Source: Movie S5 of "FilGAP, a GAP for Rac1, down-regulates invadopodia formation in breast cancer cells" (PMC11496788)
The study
The authors alter the amount or activity of FilGAP, a protein that switches off the small GTPase Rac1, in cultured breast cancer cells and examine invadopodia, the actin-rich protrusions with which tumor cells degrade the matrix beneath them.

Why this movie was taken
It is the wild-type FilGAP overexpression condition in a set that also includes GFP-only control cells and cells expressing a GAP-deficient FilGAP or Rac1. A rat mammary adenocarcinoma MTLn3 cell, co-transfected with mCherry-cortactin and GFP-tagged wild-type FilGAP, was plated on gelatin, serum-starved and stimulated with EGF (50 ng/ml) just before imaging. The single grayscale panel should be mCherry-cortactin, a core component of invadopodia, although the file carries no channel label; GFP-FilGAP is not shown separately. The authors score newly emerging cortactin spots as new invadopodia. Fluorescence microscopy, 100× objective, 37°C, one frame every 2 min for 1 hour; the printed clock reads 00:00 to 01:00 (hours:minutes). Scale bar 10 µm.

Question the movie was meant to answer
How do cortactin distribution and cortactin spots behave over the hour after EGF in a cell with extra FilGAP?

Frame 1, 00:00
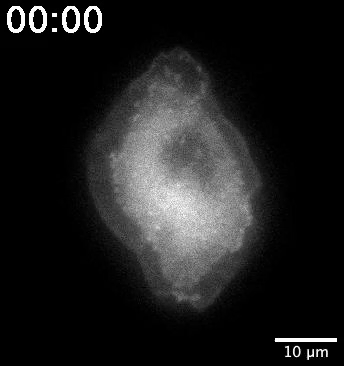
Cortactin in this MTLn3 carcinoma cell is still mostly a diffuse cytoplasmic pool, with only a little gathered into discrete assemblies. Cortactin binds actin filaments and Arp2/3 and stabilises branched networks, so it marks both the edges of lamellipodia and invadopodium cores. In MTLn3 cells, other work shows EGF triggering a cofilin- and Arp2/3-dependent burst of protrusion within minutes, and Src/Arg phosphorylation of cortactin that promotes actin assembly in invadopodium precursors. Rac1 drives lamellipodia, but its role at invadopodia is disputed: some work finds Rac1 and PAK1 driving their disassembly (PMC5388532), other work finds Rac1 needed for invadopodia to form and degrade firm matrix (PMC4602187). Extra FilGAP, a Rac GAP that binds filamin A, should lower Rac1-GTP, so it could either prolong spots or prevent them, and the movie asks which. In other cells EGF itself phosphorylates FilGAP and relieves its block on lamellipodia (PMC10904226), so the restraint may be partial.

At time zero the signal is highest beside the cortactin-poor nucleus, probably because the cytoplasm is thickest there. A thin, dim lamella surrounds the cell body, with only a faint, patchy cortactin rim at one pole and no strong continuous band at the edge. Small spots sit mainly where the body meets the lamella, with a short cluster near the opposite pole. They could be invadopodium precursors, ruffles or endosome-associated actin; without a gelatin-degradation readout, one frame cannot say. They serve as the baseline against which new spots can be judged.

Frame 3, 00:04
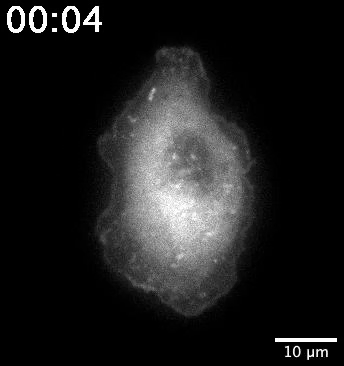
The cell is remodelling its cortical actin within minutes of EGF, and part of the diffuse cortactin now sits in discrete assemblies. Distinct spots roughly triple by 00:02, from about a dozen to nearly forty, and about thirty remain at 00:04. By 00:02 the smooth lamella has broken into lobes outlined by a thin cortactin rim, one flank is drawn out to a point, and the brightest spots lie near the narrow pole and beside the nucleus. By 00:04 that point has pulled back, the flank between lobes is indented and the cell covers slightly less area than at the start, so protrusion is local and short-lived rather than a broad advance. Extra FilGAP has not abolished edge activity; residual Rac1, or Cdc42 and cofilin, could drive it.

Most spots from 00:02 are gone or moved by 00:04, while others appear beneath or above the nucleus and through the cell body. Two sites do persist: a spot at the lower nuclear margin, and one near the narrow pole that becomes a short bar by 00:04. The new spots may be invadopodium precursors, but such fast turnover also fits ruffles or endosomal actin, and a focus shift may have sharpened some.

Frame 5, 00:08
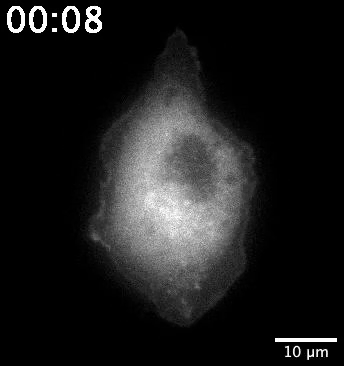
The cell is elongating while most of the cortactin assemblies formed just after EGF are lost, from about thirty distinct spots at 00:04 to fewer than ten by 00:06. The bar near the narrow pole shrinks to a dot by 00:06 and is gone by 00:08; its site has held cortactin since 00:02, so it lasted at least four minutes and is the longest-lived so far. The spot at the lower nuclear margin is already gone by 00:06. The bright spot at the side of the nucleus then lies about 5 µm from it, probably one of the spots seen over the nucleus at 00:04, and it too has vanished by 00:08. Turnover this fast would fit precursors that fail to stabilise; actin on endosomes would also fit. If lower Rac1 activity prolongs invadopodia, these early spots do not show it; if it hinders their formation or stabilisation, they are compatible. The simultaneous loss of spots over the nucleus could partly be focus leaving the ventral surface.

Edge actin remains active. The narrow pole extends about 2.5 µm into a tapered, cortactin-poor tip. The opposite pole gathers a thick cortactin band at 00:06, probably a ruffle or fold, then advances with a few faint spots behind its edge. The indented flank fills out, and one corner gains a small cortactin-rich protrusion, again local rather than all-round.

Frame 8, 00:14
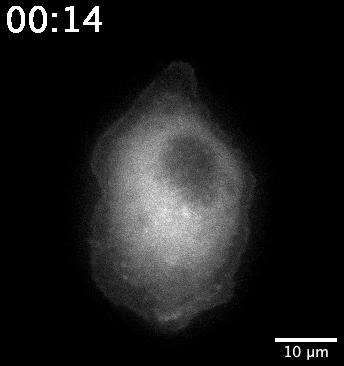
The cell has reversed its elongation: it retracts at the narrow pole while spreading around the opposite end. The tapered tip thins by 00:10 and then pulls back about 5 µm by 00:12, ending blunt. A change this quick suggests that weak adhesion gave way to actomyosin tension, so the earlier lengthening was transient.

At the other end, a side lobe forms at 00:10 with a cortactin line at its base, a narrower lobe extends at 00:12, and by 00:14 the adjacent flank has spread several micrometres, with a bright cortactin band near the pole's edge. These shifting lines are probably ruffles or folds where branched actin concentrates. Lamellipodial machinery therefore still works locally despite extra FilGAP.

A few small spots appear behind this end and beside the nucleus, but they shift by micrometres or vanish between frames. None is yet stable enough to call a maturing invadopodium; the newest, at 00:14, remain candidates. Most cortactin is still diffuse.

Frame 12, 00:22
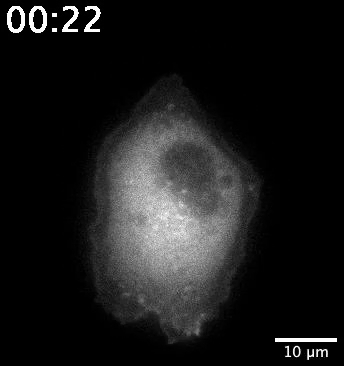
Actin assembly at the wide pole now alternates with retraction, so the edge fragments instead of advancing as one lamellipodium. The cortactin band shifts to one corner at 00:16 and is lost as the margin smooths at 00:18. Lobes then split, and by 00:22 a deep notch separates them, with cortactin concentrated at one lobe's corner. The flank beside the nucleus bulges by 00:18 and partly withdraws by 00:20, while the narrow pole loses about another 2 µm. Local protrusion without sustained spreading would fit low Rac1-GTP, but this cell alone cannot show that.

One more durable cortactin assembly is now a candidate. A spot behind the wide pole occupies nearly the same place at 00:16, 00:18 and 00:22, drifting only about 1 µm in all, but is not clear at 00:20, so it may have reassembled or left focus. A spot at the narrow pole's base is seen in every frame from 00:16 to 00:22, but it shifts by about 1 µm each time, more like a moving vesicle or a succession of spots than an anchored invadopodium. Spots around the nucleus come and go, being clearest at 00:18 and 00:22; some lie near a rounded, cortactin-poor compartment nearly 2 µm wide that has sat beside the nucleus since about 00:08, possibly a macropinosome or other vacuole, so endosomal actin is as likely as precursors.

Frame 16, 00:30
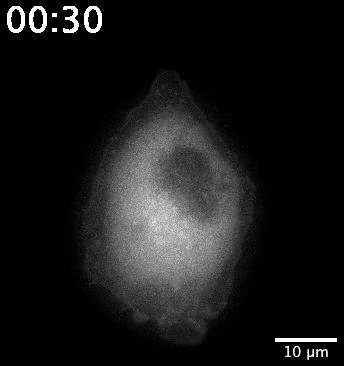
The cell keeps assembling branched actin in brief local bursts, but none of its cortactin assemblies has clearly become long-lived. At 00:24 the lobes at the wide pole round out and fill part of the notch, with cortactin chains along the nearby flank and clustered spots inside the larger lobe. Most of these are lost by 00:26, when a thin line lies near the edge. Two larger patches appear behind one corner at 00:28, then fade as that corner withdraws, leaving a scalloped margin and a small lobe by 00:30. This turnover at a moving edge fits ruffles or folds better than stable invadopodia.

The two spots followed to 00:22 cannot be traced further, and the spots around the nucleus have largely faded; a bright one in the cell body at 00:28 is gone by 00:30. They probably disassembled, although softer focus at 00:26 and 00:30 could hide ventral spots. The rounded, cortactin-poor compartment beside the nucleus does persist, so this vacuole outlasts every cortactin spot near it. Half an hour after EGF this cell holds few durable spots; whether extra FilGAP causes that cannot be read from it alone.

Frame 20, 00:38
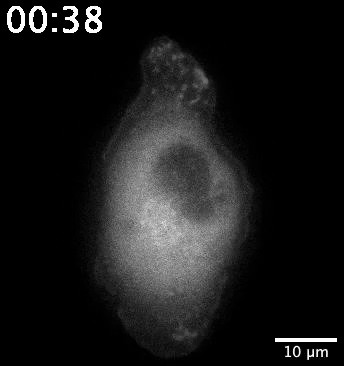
The cell has switched its main site of branched-actin assembly to the narrow pole, which turns from a retracting tip into an advancing lobe. It extends about 5.5 µm over eight minutes and broadens into a rounded head. Cortactin patches appear near the tip at 00:34; by 00:36 the tip is still enriched and a few spots lie farther back, and by 00:38 many spots, a curved segment and a bright band along one side fill the lobe. The band probably marks a ruffle. A couple of spots lie within about 0.3 µm of their 00:36 positions although the tip has moved on by about 2 µm, which makes them new invadopodium candidates, but two frames cannot show stability, and endosomal actin or small ruffles remain possible.

The wide pole forms a scalloped cortactin rim at 00:34, loses most of it by 00:36, then pushes out a smooth lobe with a cluster behind its edge. The body narrows as both ends lengthen, perhaps through lateral contraction. Polarised protrusion is thus possible with extra FilGAP. In other cells, EGF leads the kinase RSK to phosphorylate FilGAP and weaken its suppression of lamellipodia (PMC10904226), which could contribute here, though neither FilGAP nor Rac1 is visible.

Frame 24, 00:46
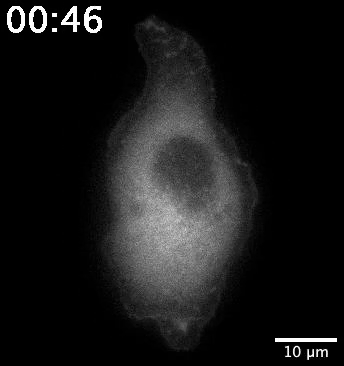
The cell keeps one dominant protrusion, at the narrow pole, while its branched-actin assemblies continue to turn over within it. The tip gains about another 3.5 µm, but unevenly: about 2 µm by 00:40, a pause at 00:42, then a slower advance. One side of the lobe draws in to form a curved neck, so protrusion there has now lasted over ten minutes. The nucleus rounds up and shifts by 1.5 to 2 µm toward this pole, as if the cell body were beginning to follow its new front. Cortactin moves from a side band at 00:38 to a thin line along that flank at 00:40, a scatter of fine spots at 00:42, and short arcs behind the tip by 00:46. These probably mark ruffles or folds. Of the candidates at 00:38, one at the lobe's base may survive as a brighter spot at 00:40 but is lost by 00:42, so none looks like a mature invadopodium.

The wide pole withdraws about 2.5 µm by 00:40, then pushes out a narrow lobe with a cortactin patch at its base, seen near there since 00:44. Faint spots over the nucleus at 00:42 are gone by 00:44; a focus change could contribute. Directed protrusion thus continues with extra FilGAP, without evident spot stabilisation in this cell.

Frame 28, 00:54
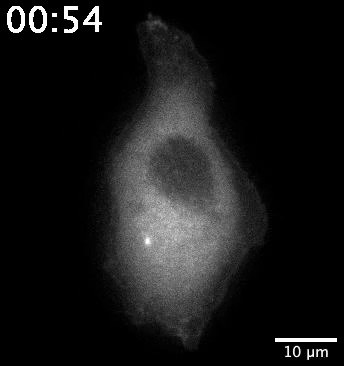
The cell has now assembled its strongest invadopodium candidate so far, a single compact cortactin spot in the body between the nucleus and the wide pole. The spot is absent at 00:48, appears at 00:50, grows larger and brighter by 00:52, and is slightly smaller at 00:54. It stays in place to within a few tenths of a micrometre while both poles remodel. Growth at a fixed site well behind the edge fits a precursor building branched actin against the gelatin better than a ruffle does. An actin-coated endosome or a cortactin aggregate remains possible, and four minutes is no longer than some earlier spots lasted.

Elsewhere turnover continues. The narrow pole's advance stalls, with cortactin concentrating at its tip at 00:50 and then dispersing. The wide-pole lobe withdraws about 1 µm, gathers patches at 00:50 and re-extends by 00:52. The flank near the nucleus spreads a thin, cortactin-poor lamella by about 1.5 µm.

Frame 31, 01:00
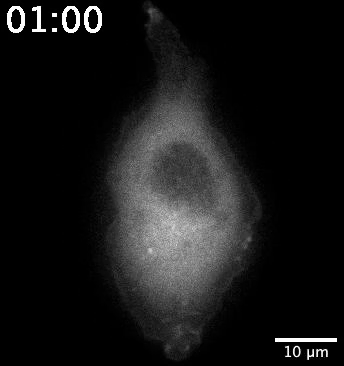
The cell's strongest invadopodium candidate divides and fades instead of maturing. By 00:56 the single cortactin spot has become two dimmer ones about 1 µm apart, and by 00:58 they lie about 1.4 µm apart. Their summed signal at 00:56 is close to that of the single spot at 00:54, which fits a split better than an unrelated new spot. The part at the original site stays within about 0.3 µm of it while dimming and is nearly gone by 01:00; the part nearer the wide pole holds its place and remains, dim and about 1.7 µm from the original site. The nucleus moves about 1 µm the same way, but the first part does not follow it, so cell-body movement explains little of the displacement. Having lasted at least ten minutes, this assembly outlives any other compact body spot followed here. A precursor splitting as it disassembles or an actin-coated endosome dividing could both explain it.

Edge actin stays dynamic. The narrow pole advances at least 2 µm but thins, with cortactin at its tip; the wide pole sharpens to a point, then reopens as a rounded lobe rimmed with spots, probably ruffles. The nuclear flank withdraws slightly, leaving new spots nearby.

Over the hour, extra FilGAP permits cortactin assembly, but this cell shows no lasting population of stable spots.

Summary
Cortactin binds and stabilises Arp2/3-branched actin, so its signal reports actin assembly at protruding edges and in candidate invadopodia of this MTLn3 cell. EGF is known to trigger such assembly, and extra FilGAP should lower Rac1-GTP, though neither Rac1 activity nor FilGAP is visible here. Most cortactin stays diffuse all hour. Between 00:02 and 00:08 the lamella reshapes into lobes while a burst of spots, the largest of the hour, forms and mostly disappears. The narrow pole extends by 00:08, then retracts, and until 00:30 the wide pole alternates between protrusion and withdrawal; both poles and the nucleus shift about 3 to 5 µm toward the wide pole. From about 00:30 the narrow pole advances, with cortactin in shifting spots and arcs, and the nucleus moves partly back toward it. It stalls around 00:50 and then advances again while thinning. The cell lengthens from about 44 to at least 58 µm and narrows slightly. The most persistent compact spot followed in the cell body appears at 00:50, grows, divides by 00:56 and leaves a dim remnant at 01:00. Branched actin therefore keeps assembling, but mostly turns over within minutes.

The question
Partly. Cortactin remains mainly cytoplasmic, with transient enrichment at edges and in spots. Spots peak at 00:02–00:04 and re-emerge repeatedly (00:16–00:24, 00:34–00:42, 00:50 and 01:00), but few can be followed beyond a few minutes. The clearest, at 00:50–01:00, lasts at least ten minutes and splits. I see no progressive build-up of stable spots. In the companion movies, the GFP-only cell also has an early burst, but one bright spot there lasts nearly the whole hour, and the cells with GAP-deficient FilGAP or extra Rac1 hold bright spots for about half an hour or longer. That fits fewer durable assemblies with wild-type FilGAP, but it is one cell per condition, so it cannot show an effect of FilGAP. There are no pre-EGF frames or gelatin-degradation readout, and ruffles and endosomal actin can look similar. Image detail is sharpest at 00:02–00:04 and softer later, notably at 00:26 and 00:30, and the cell's signal falls by about a fifth, so some ventral spots may be hidden.

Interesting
The cell sustains one dominant protrusion after half an hour of competition between poles. Locally retained Rac1, or Cdc42, could drive it. EGF-activated RSK can also phosphorylate FilGAP and relieve its block on lamellipodia in other cells (PMC10904226). The elongation is certain; the cause is a guess. A Rac1 FRET sensor combined with GFP-FilGAP imaging, compared with GFP-only cells and a non-phosphorylatable FilGAP, would test this.

The wide pole repeatedly pushes out rounded lobes with cortactin at their base or rim (00:30, 00:46, 01:00). Earlier work links FilGAP overexpression to membrane blebbing and rounded, amoeboid cells (PMC5224849), so these might be pressure-driven, but small lamellipodia are equally plausible and this cell elongates rather than rounding up. My confidence is low. Imaging membrane and F-actin every few seconds, with ROCK or myosin inhibition, would distinguish them.

The spot followed from 00:50 becomes two, and the surviving part lies about 1.7 µm from the original site. It could be a disassembling precursor or a dividing endosome. The division is fairly clear, its identity is not. Co-imaging Tks5, an endosomal marker and fluorescent gelatin by TIRF would decide.

